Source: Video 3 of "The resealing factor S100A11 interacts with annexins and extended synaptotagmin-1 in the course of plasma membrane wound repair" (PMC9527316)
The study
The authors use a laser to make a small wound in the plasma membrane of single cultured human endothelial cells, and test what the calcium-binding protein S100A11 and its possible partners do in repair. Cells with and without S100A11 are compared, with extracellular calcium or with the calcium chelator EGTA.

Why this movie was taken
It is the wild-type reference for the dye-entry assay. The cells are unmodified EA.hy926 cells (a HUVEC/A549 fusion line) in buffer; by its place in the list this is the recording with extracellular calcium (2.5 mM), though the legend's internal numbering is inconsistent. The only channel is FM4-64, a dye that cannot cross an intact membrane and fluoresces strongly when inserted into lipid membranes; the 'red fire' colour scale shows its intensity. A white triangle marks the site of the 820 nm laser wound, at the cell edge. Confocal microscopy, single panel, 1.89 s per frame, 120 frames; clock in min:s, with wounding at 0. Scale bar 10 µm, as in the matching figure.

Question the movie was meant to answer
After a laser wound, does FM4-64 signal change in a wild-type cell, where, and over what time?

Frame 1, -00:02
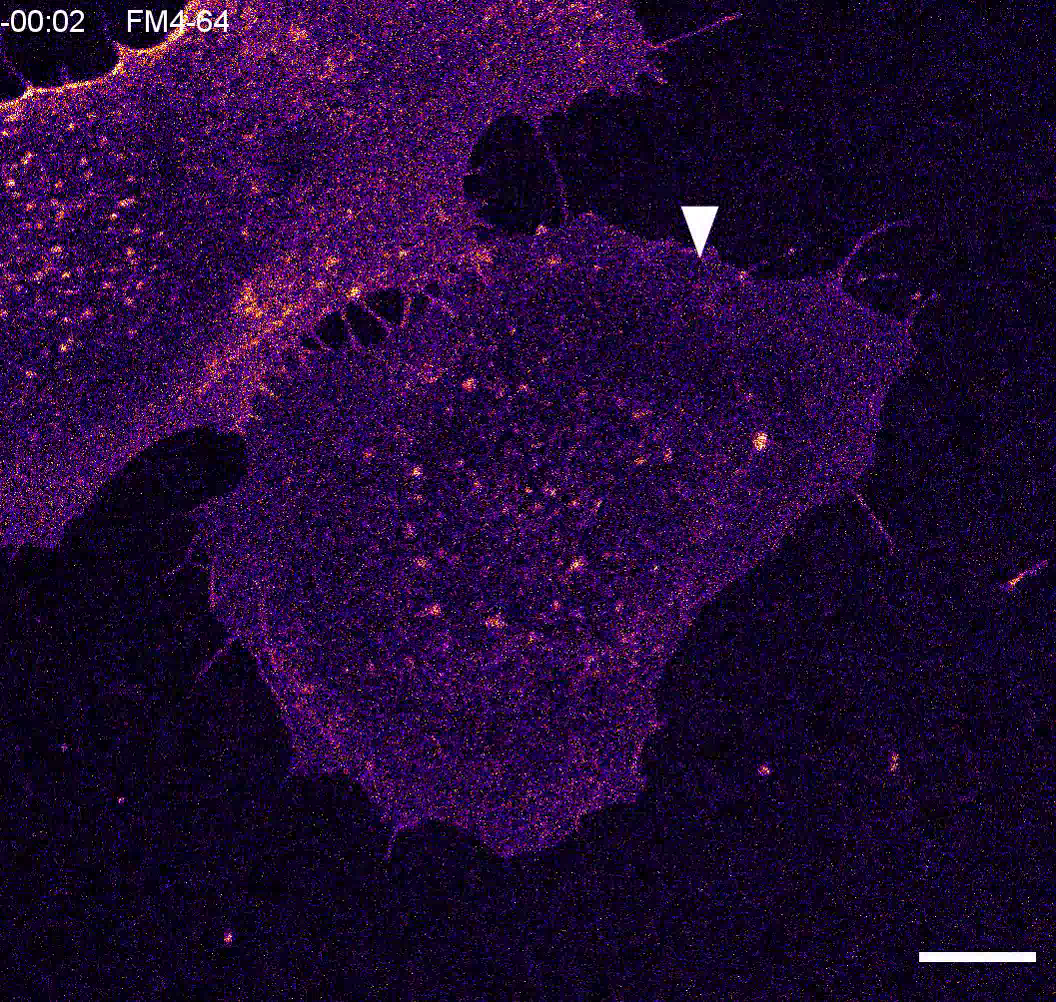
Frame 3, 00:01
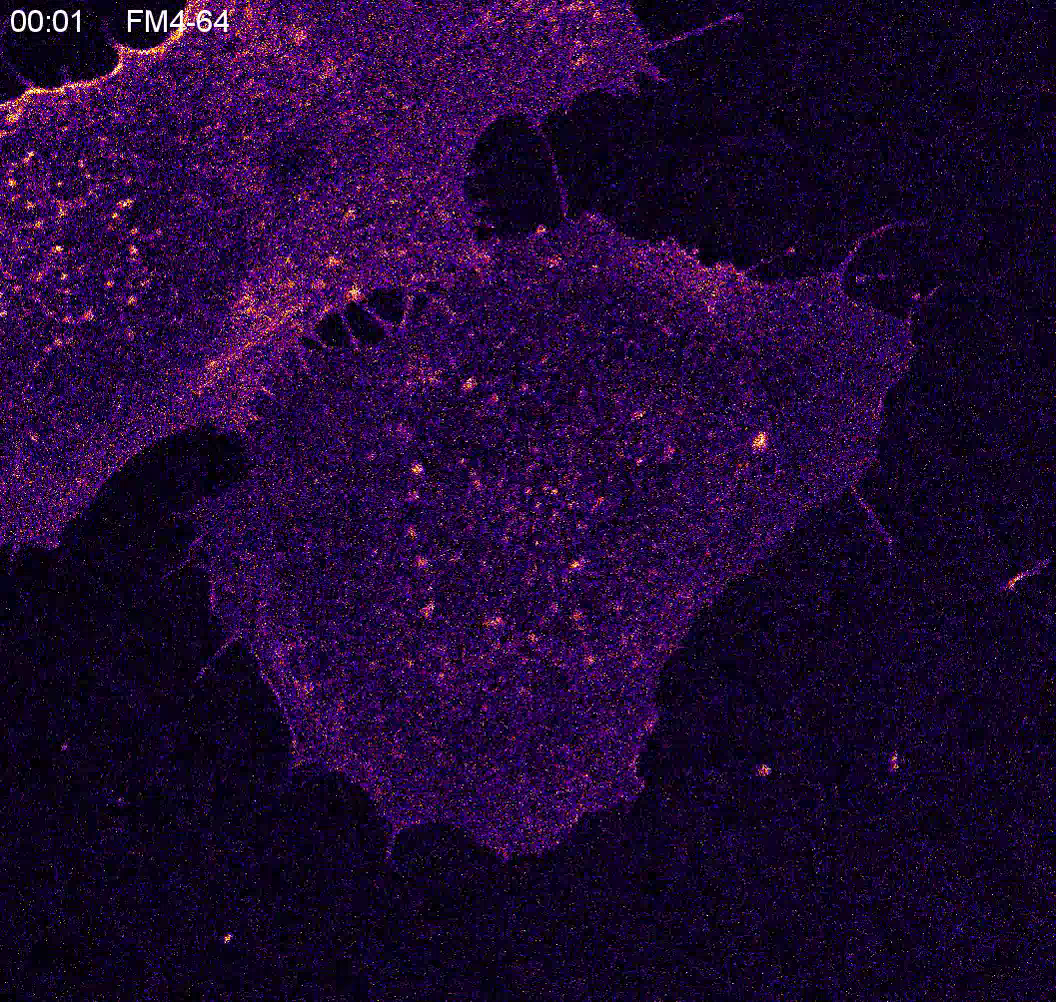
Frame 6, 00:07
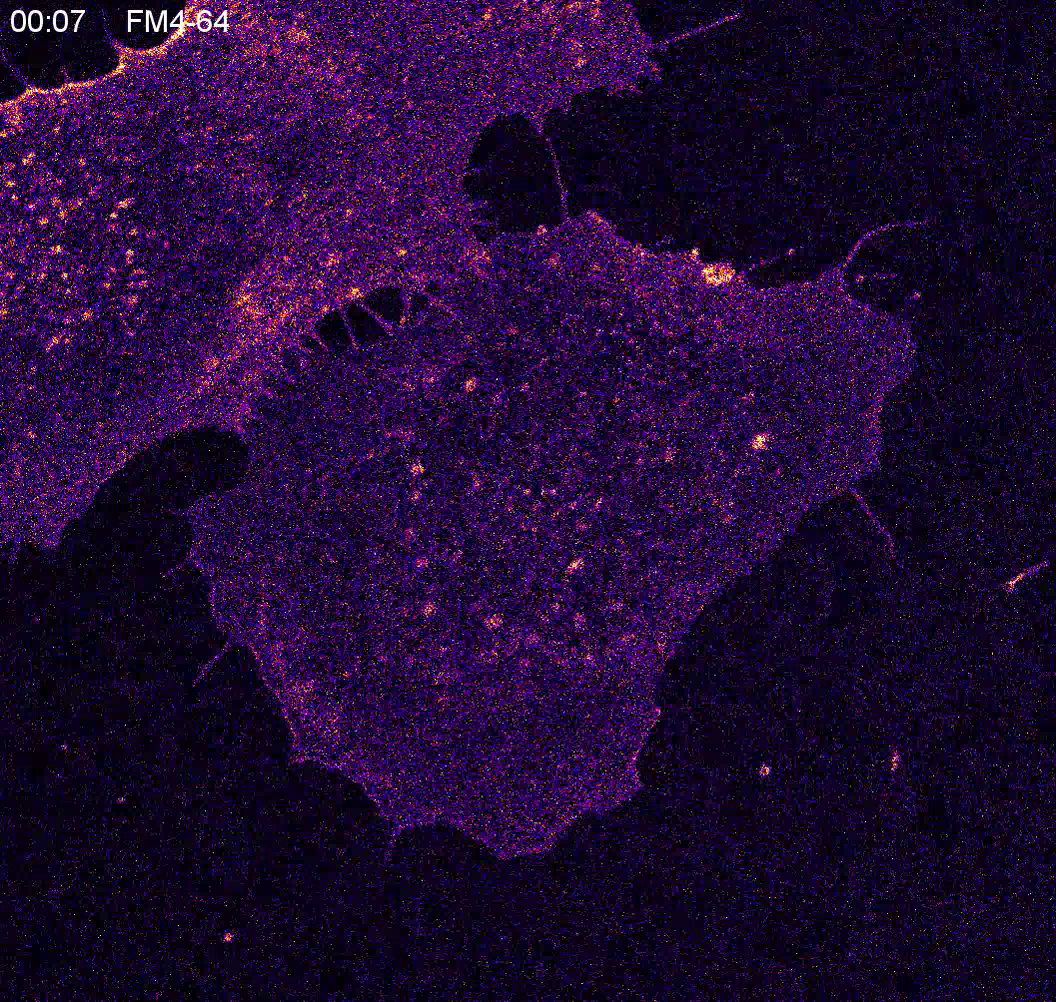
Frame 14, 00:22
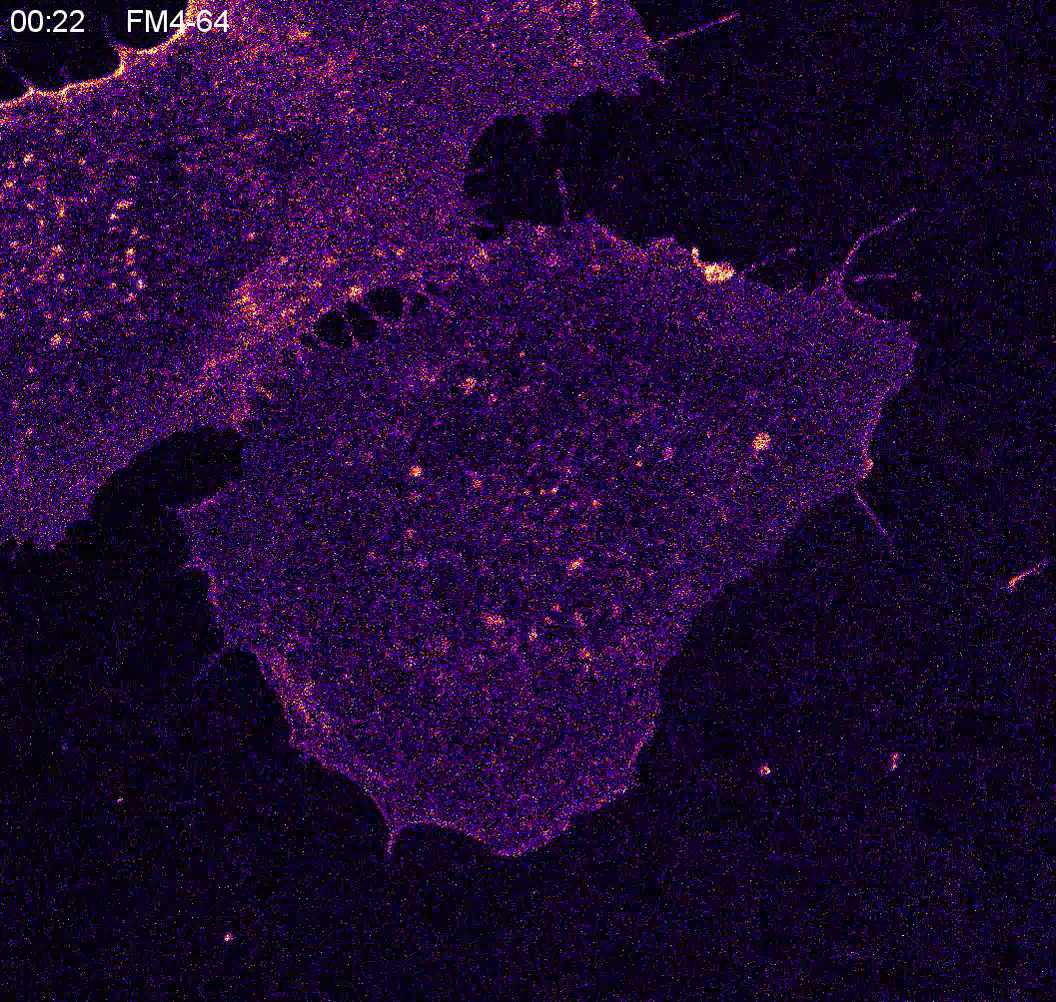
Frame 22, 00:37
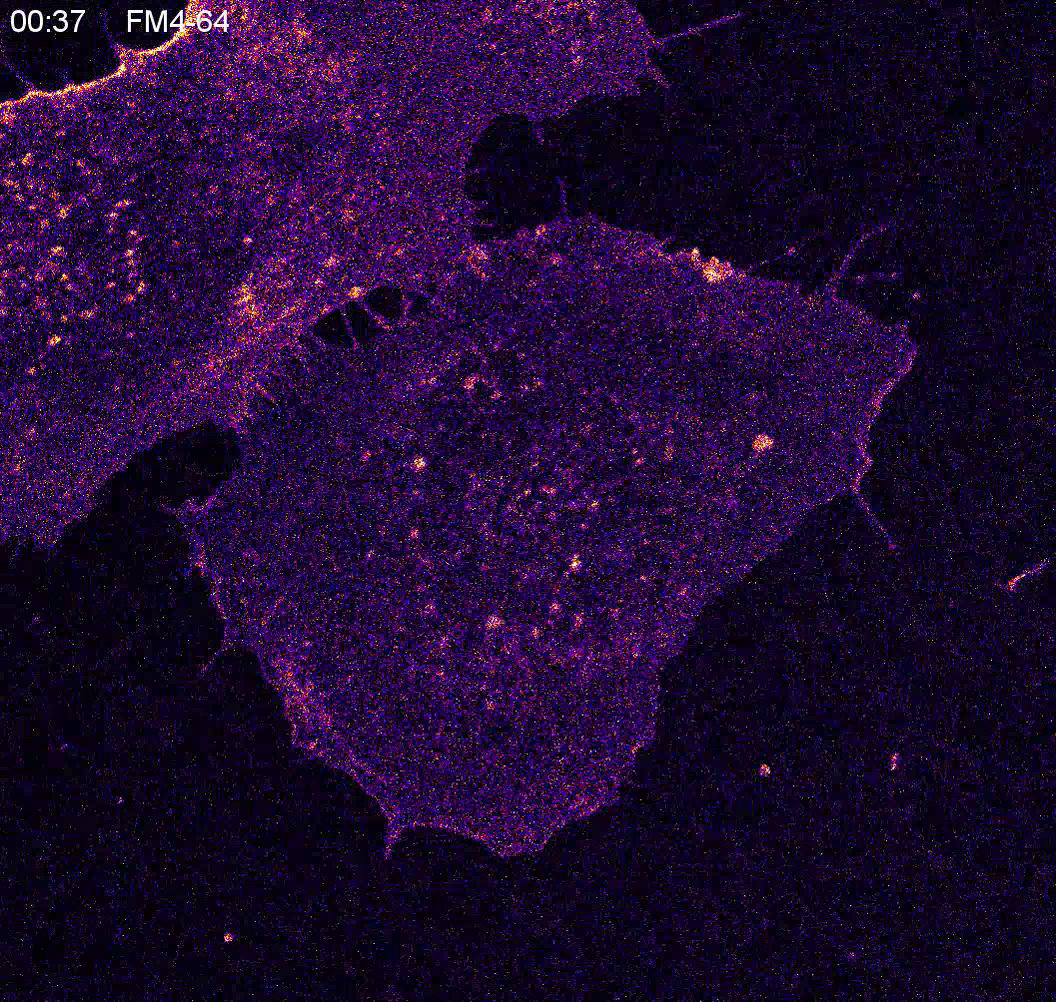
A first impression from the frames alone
The broad FM4-64 patch around the wound fades although dye remains outside the cell. Seen: the patch appears within one frame and spreads until about 00:03. It falls below half of its peak by 00:22 and to about a quarter by 00:37, with no label front moving deeper; the endosome-like puncta do not dim in parallel. Known: FM dye that enters through a hole usually stays in internal membranes, so a sealed cell is expected to plateau. Inference: the loss needs a further process. The dye may redistribute through continuous ER, diluting below detection. Alternatively, the patch may be short-lived excess surface membrane (ruffling, exocytosis or swelling of a thin lamella) that later relaxes. In the second case much of the early signal would not be entry, and a dye-entry curve would mix two things.

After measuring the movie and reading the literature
Dye glow around a healed wound fades
After a small laser wound in one normal cell, the glow of a membrane dye behind the hole fades within half a minute while a very faint glow builds up deeper in that cell, which suggests the dye spreads out, although two of three other healed cells fade without a visible gain inside.

The check that matters most came out mixed. If the fading dye simply spreads, deeper parts of the same cell must brighten. They do in 2 of 4 repaired cells (Videos 3 and 10), not in Videos 5 and 6. Spread is therefore my leading reading for this movie only.

A laser hole lets FM4-64, a dye that cannot cross intact membrane, into a wild-type endothelial cell before it seals. The first reader saw a broad glow behind the wound fade and thought nothing moved deeper.

The fade is seen. The glow 2.5-8 um from the wound peaks 3.8 s after wounding and falls to 31% at 22 s and 24% at 37 s. The wound clot and tracked endosome-like spots hold. All 4 repaired cells in calcium fade; both unsealed cells, EGTA and S100A11 knockout, do not (Fig S2).

The statement that no label moves inward does not hold here. Peaks come later with distance, from 3.8 s at 3 um to 17 s at 15 um with one band out of order, and the patch widens for 9 s. By 77 s the region 14-38 um away has gained about 2700-3000 units, whichever of three zero levels is used, against about 1400 lost near the wound. When the gain begins is uncertain: at 32 s it is nil without correction and clear with either reference. The gain sits in the interior rather than the margin. It exceeds the loss, so slow uptake may add to it.

Video 10 carries an ER protein, E-Syt1. There label also moves inward, and the dye's fine texture transiently matches E-Syt1 in the patch (r 0.06, 0.23, 0.06) but not elsewhere in the cell. This is one cell; total label there depends on the zero level and falls late.

The cause is inferred. Dilution through ER and other internal membranes fits Video 3 best, about 60%. Short-lived surface membrane at the retracting edge is the main rival, fits Videos 5 and 6 at least as well, and cannot be excluded for the first 4 s. Loss or bleaching of internal dye is next. The width stops growing at 9 s, which free diffusion does not explain.

The paper says dye labels internal membranes, calls wild-type signal restricted to the wound, and plots a flat whole-cell curve. That fits spread, but control HUVEC in Fig 7E return to baseline and Fig 2C shows no gain. No regional trace was found. PMC10161044 uses the same whole-cell readout. What is left is a modest caution: a region near the wound can rise and fall while the whole-cell curve is flat.

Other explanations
(1) Short-lived excess surface membrane (ruffle, bleb, exocytosis, contracted lamella), main cause in Video 3 about 20%. For: margin retracts in frames 4-6; steep drop f4 to f5; Videos 5 and 6 fade with no inward gain and Fig 2A shows an irregular membrane mass at the edge. Against: ordered inward peaks and late deep gain in Video 3; ER texture in Video 10. Not excluded for the first 2-4 s.
(2) Bleaching or loss of internal dye, about 12%. For: fading in place after 9 s; no gain in Videos 5 and 6; Video 10 total falls late. Against: puncta and clot hold; deep gain in Video 3.
(3) Focus drift or display artefact, about 5%. The f20-34 dip is about 1.5 units against a patch of about 20, and the fade is well under way before it.
(4) Deep gain is wound-triggered uptake unrelated to the patch; it could coexist with 1 or 2. The neighbour does not gain to 77 s, but this does not exclude uptake only in the wounded cell.

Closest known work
Nearest, PMC9527316 (source, opened): same movie; internal-membrane labelling and a flat whole-cell curve are stated or plotted; Fig S8A even shows FM4-64 with an ER protein. Left as new: only the regional rise and fall and the faint inward gain.
PMC10161044 (opened, passages): HUVEC, same wound and dye; resealing within 30 s; whole-cell influx corrected by an uninjured cell, plateau read as repair. No patch fading or spread in the passages read.
PMC4942495 (opened, passages): FM1-43 laser assay; dye partitions rapidly into and out of bilayers but cannot cross them. No regional fade in the passages read.
PMC3776555 (opened): no match for the dye terms; not informative.
PMC11672324 (not opened, abstract start): compensatory endocytosis near the wound; possible source of slow gain.

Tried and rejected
Redistribution as a rule for repaired cells: rejected, Videos 5 and 6 show no inward gain. Strict conservation: not shown; totals depend on the zero. Simple 2D diffusion: w^2 is not linear in time, so the fitted D of about 0.8 um^2/s is not used. Fixed-ROI puncta dimming (86.6 to 63.3): not seen when tracked. First ER-correlation run: band amplitudes disagree with a check, most likely a background mask; redone in a check. A check and the end of a check failed; rerun in a check. Seven searches (25, 26, 29, 30, 35, 38, 39) surfaced no paper on regional fading of FM dye after sealing; titles and abstract openings only.

